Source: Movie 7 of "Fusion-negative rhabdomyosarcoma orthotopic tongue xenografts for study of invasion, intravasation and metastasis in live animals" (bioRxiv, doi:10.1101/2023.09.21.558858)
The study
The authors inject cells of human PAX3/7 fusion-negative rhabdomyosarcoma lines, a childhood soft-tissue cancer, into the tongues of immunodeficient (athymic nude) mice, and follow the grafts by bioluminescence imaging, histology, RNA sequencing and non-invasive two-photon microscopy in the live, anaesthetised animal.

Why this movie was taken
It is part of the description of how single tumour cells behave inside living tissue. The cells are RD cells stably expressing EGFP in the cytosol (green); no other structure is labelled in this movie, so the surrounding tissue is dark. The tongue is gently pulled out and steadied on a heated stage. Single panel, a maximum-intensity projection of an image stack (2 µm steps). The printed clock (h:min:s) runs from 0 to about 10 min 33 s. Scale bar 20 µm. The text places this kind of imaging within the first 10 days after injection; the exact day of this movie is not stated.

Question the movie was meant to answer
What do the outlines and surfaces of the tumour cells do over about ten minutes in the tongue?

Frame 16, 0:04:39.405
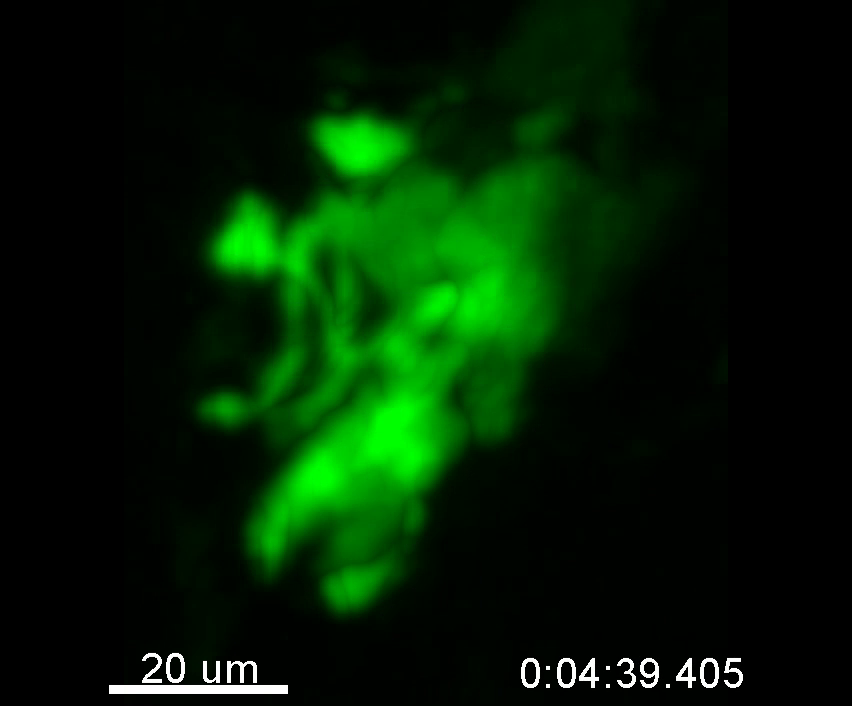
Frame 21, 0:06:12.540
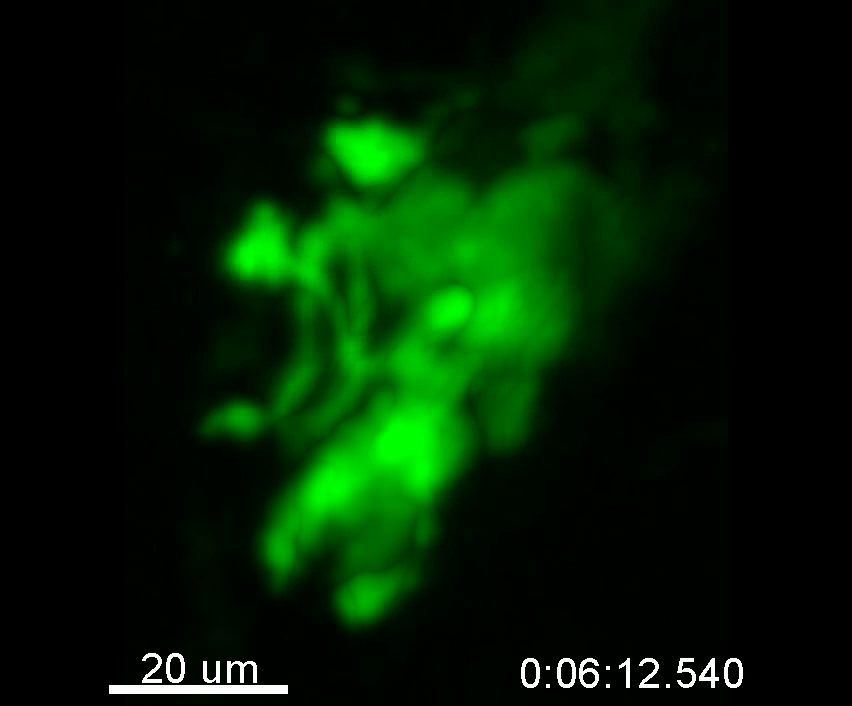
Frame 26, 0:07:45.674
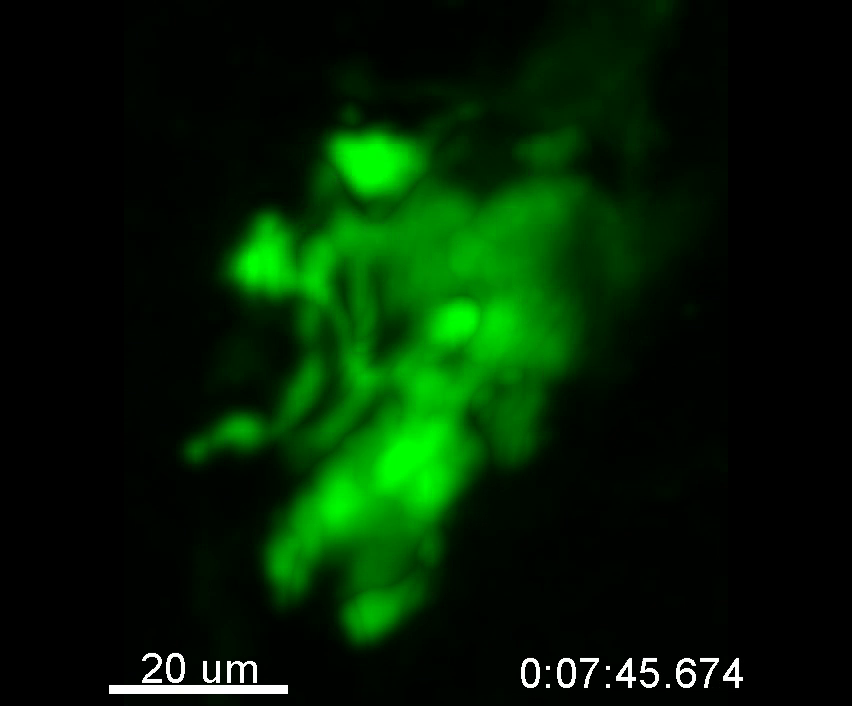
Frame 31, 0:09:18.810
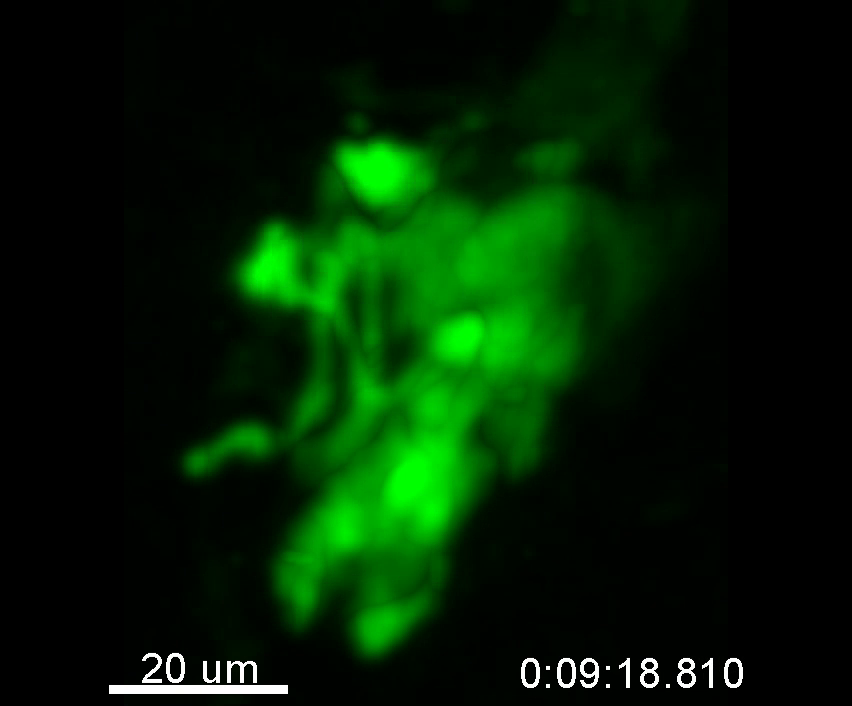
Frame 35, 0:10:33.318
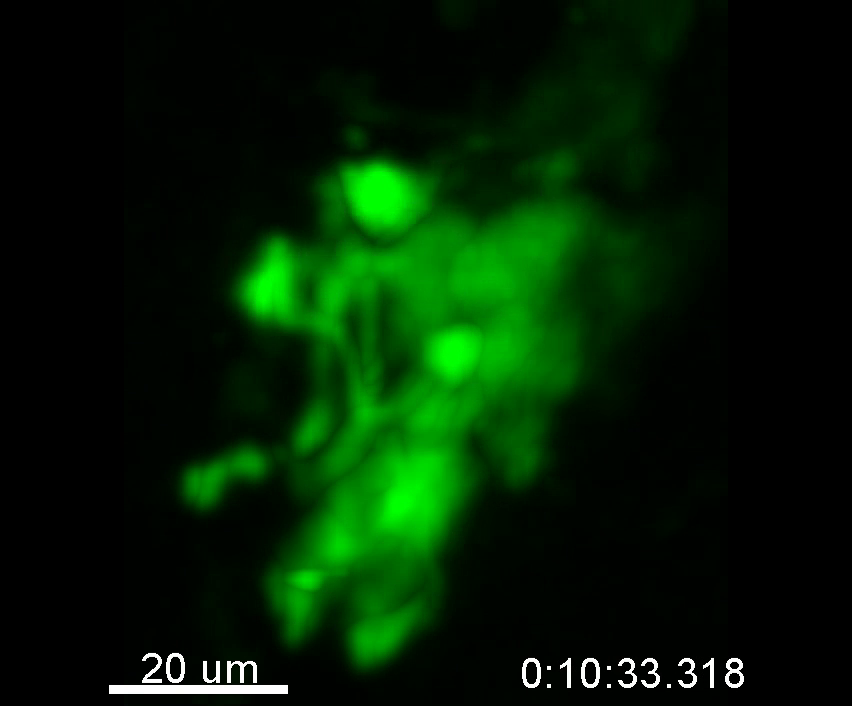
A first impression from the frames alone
Neck nearly disappears and leaves a faint bead while the cell end behind it becomes blunt: possible shedding of a large cytoplasmic fragment. Seen: the neck is thin from 3:06, dims by 9:18 and has almost faded at 10:33. One faint bead lies in the gap, and the cell end facing it is brighter and blunter. The part beyond the neck holds more signal than before. Inference: a liquid-filled thread being drawn out can pearl and pinch, and blunting of the stump suggests cytosol recoiling on the parent side. The cell could be releasing a several-micrometre anucleate fragment, which might also be the origin of the compact bodies at the margin. The movie ends before separation can be judged, and a thread thinner than the resolution may remain.

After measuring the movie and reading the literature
Growing tumour-cell bulge with a thinning neck
One tumour cell in a living mouse tongue pushes out a bulge that keeps getting larger beyond a thin neck; the neck gets dimmer over ten minutes but is still visible at the end, so the movie does not show that the bulge breaks off.

The decisive tests of shedding could not be run: the movie has no membrane or nuclear label, no bleaching, no separate depth slices and no later time. What follows concerns one process of one cell.

A cell at the edge of an RD-EGFP cluster sends out a process that swells beyond a narrow neck. The first reader saw the neck nearly vanish and proposed that a large piece of cytoplasm was being shed.

The 35 frames contain eight distinct volumes, about 90 s apart, the same eight as Figure 7K. The claimed window is three measurements; the bead and blunt body end come from one.

The neck does dim. From 3:00 its brightness relative to its flanks falls from 0.69 to 0.29. It does not disappear: it has signal in 6 of 6 volumes and ends 34 grey levels above a local background of 13. Its apparent width has no trend, probably because of resolution. The bead stands only 2-8 levels above its sides.

Two results weaken shedding. In the last step a strand above the same body loses 22% and a junction 20%, against 24% for the neck, so that step is not special to the neck. And signal beyond the neck rises in every interval, by 20% in the last.

Other results go the other way. Over the whole series the neck loses 42% and the strand 21%, and two dim structures do not share the final drop. The body's peak falls only until the fifth volume; it then stays level and rises 17-18% at the end, while the head gains 67%. Transfer of cytosol from body to head is therefore not shown in the second half, and a turn of the head in projection could contribute.

In the other time-lapses, clear separation is seen in 0 of 4, by eye on sampled frames; Movie 6 has one ambiguous faint patch. In 1 of 4, Movie 5, a bridge dims and partly brightens again over haze, so a faint neck is not by itself a break. Movie 4 shows an advance beyond a neck that stays visible.

The best reading is a protrusion still joined by a thin neck (about 70%); pinch-off is about 13-15%. The cause of the narrowing is untested.

The paper reports this as a long thin protrusion with arrows in Figure 7K, without mentioning the neck or separation. The nearest paper opened, on megakaryocytes (PMC6211653), shows detached large protrusions by electron microscopy. What is left as new is a measured neck dimming in one tumour-cell process.

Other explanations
1. Pinch-off of a multi-micrometre fragment (first reader), about 15%. For: steady neck dimming; body brighter and blunter in the last volume; body no longer losing signal from volume 5. Against: residual neck signal; head still enlarging; the last dimming is shared by a strand and junction; no later volume. Membrane and nucleus untested.
2. Whole-cell translocation through the neck, about 30%, counted inside the best explanation. For: the head enlarges and the body dims until volume 5; Movie 4 looks similar. Against: the body has not entered the neck by the end, and brightens in the last step.
3. Two different cells overlapping in projection, about 10%. For: maximum projection; a dim lobe beside the neck; body loss and head gain do not match later on. Against: by eye the head emerges from the body's tip in volumes 1-3.
4. Dimming entirely from motion, depth or display, about 5%. For: the last step is shared. Against: earlier fall without a strand trend; row/column roughness unchanged in frame 35, so motion is not demonstrated.
5. Apoptotic fragmentation: not testable without a nuclear marker; no probability above a few per cent is claimed.

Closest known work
Opened: PMC6211653 (passages). Mouse megakaryocytes in bone marrow, intravital imaging plus electron microscopy: large protrusions (over 3 um) enter vessels and some detach; one was shown to be completely separate from its parent only by electron microscopy. Same: large protrusion with a neck in a living animal, and light microscopy being too coarse to judge separation. Differs: normal platelet-forming cells, vessel entry, separation demonstrated.
Not opened, abstract only: PMC4484459 (large oncosomes, 1-10 um, from shed blebs of prostate cancer cells; a request to open it was refused because calls had run out). PMC4448148 (tumour vesicle transfer in vivo). PMC11496675 (intravital kinetics of large vesicles from endothelial cells).
Left as new: only a measured, gradual neck dimming in one rhabdomyosarcoma protrusion. Nine title/abstract searches returned no filmed fragment shedding by rhabdomyosarcoma, which does not prove absence.

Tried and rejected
Counting frames as time points: only 8 volumes. Neck width as a measure of thinning: no trend. Neck and head values for volumes 1-2: no neck yet, and the head mask includes other cells. Movie 5 path: frame 59 failed and frame 3 took another route; both ignored. Saying that Movie 5's bridge is fainter than this neck: withdrawn, since the two ratios use different denominators. Motion in frame 35 from a streak at lower left: not shown by row/column roughness. Saturation: neck and head peaks are below it. Bleaching: mean field signal rises until 9:02.

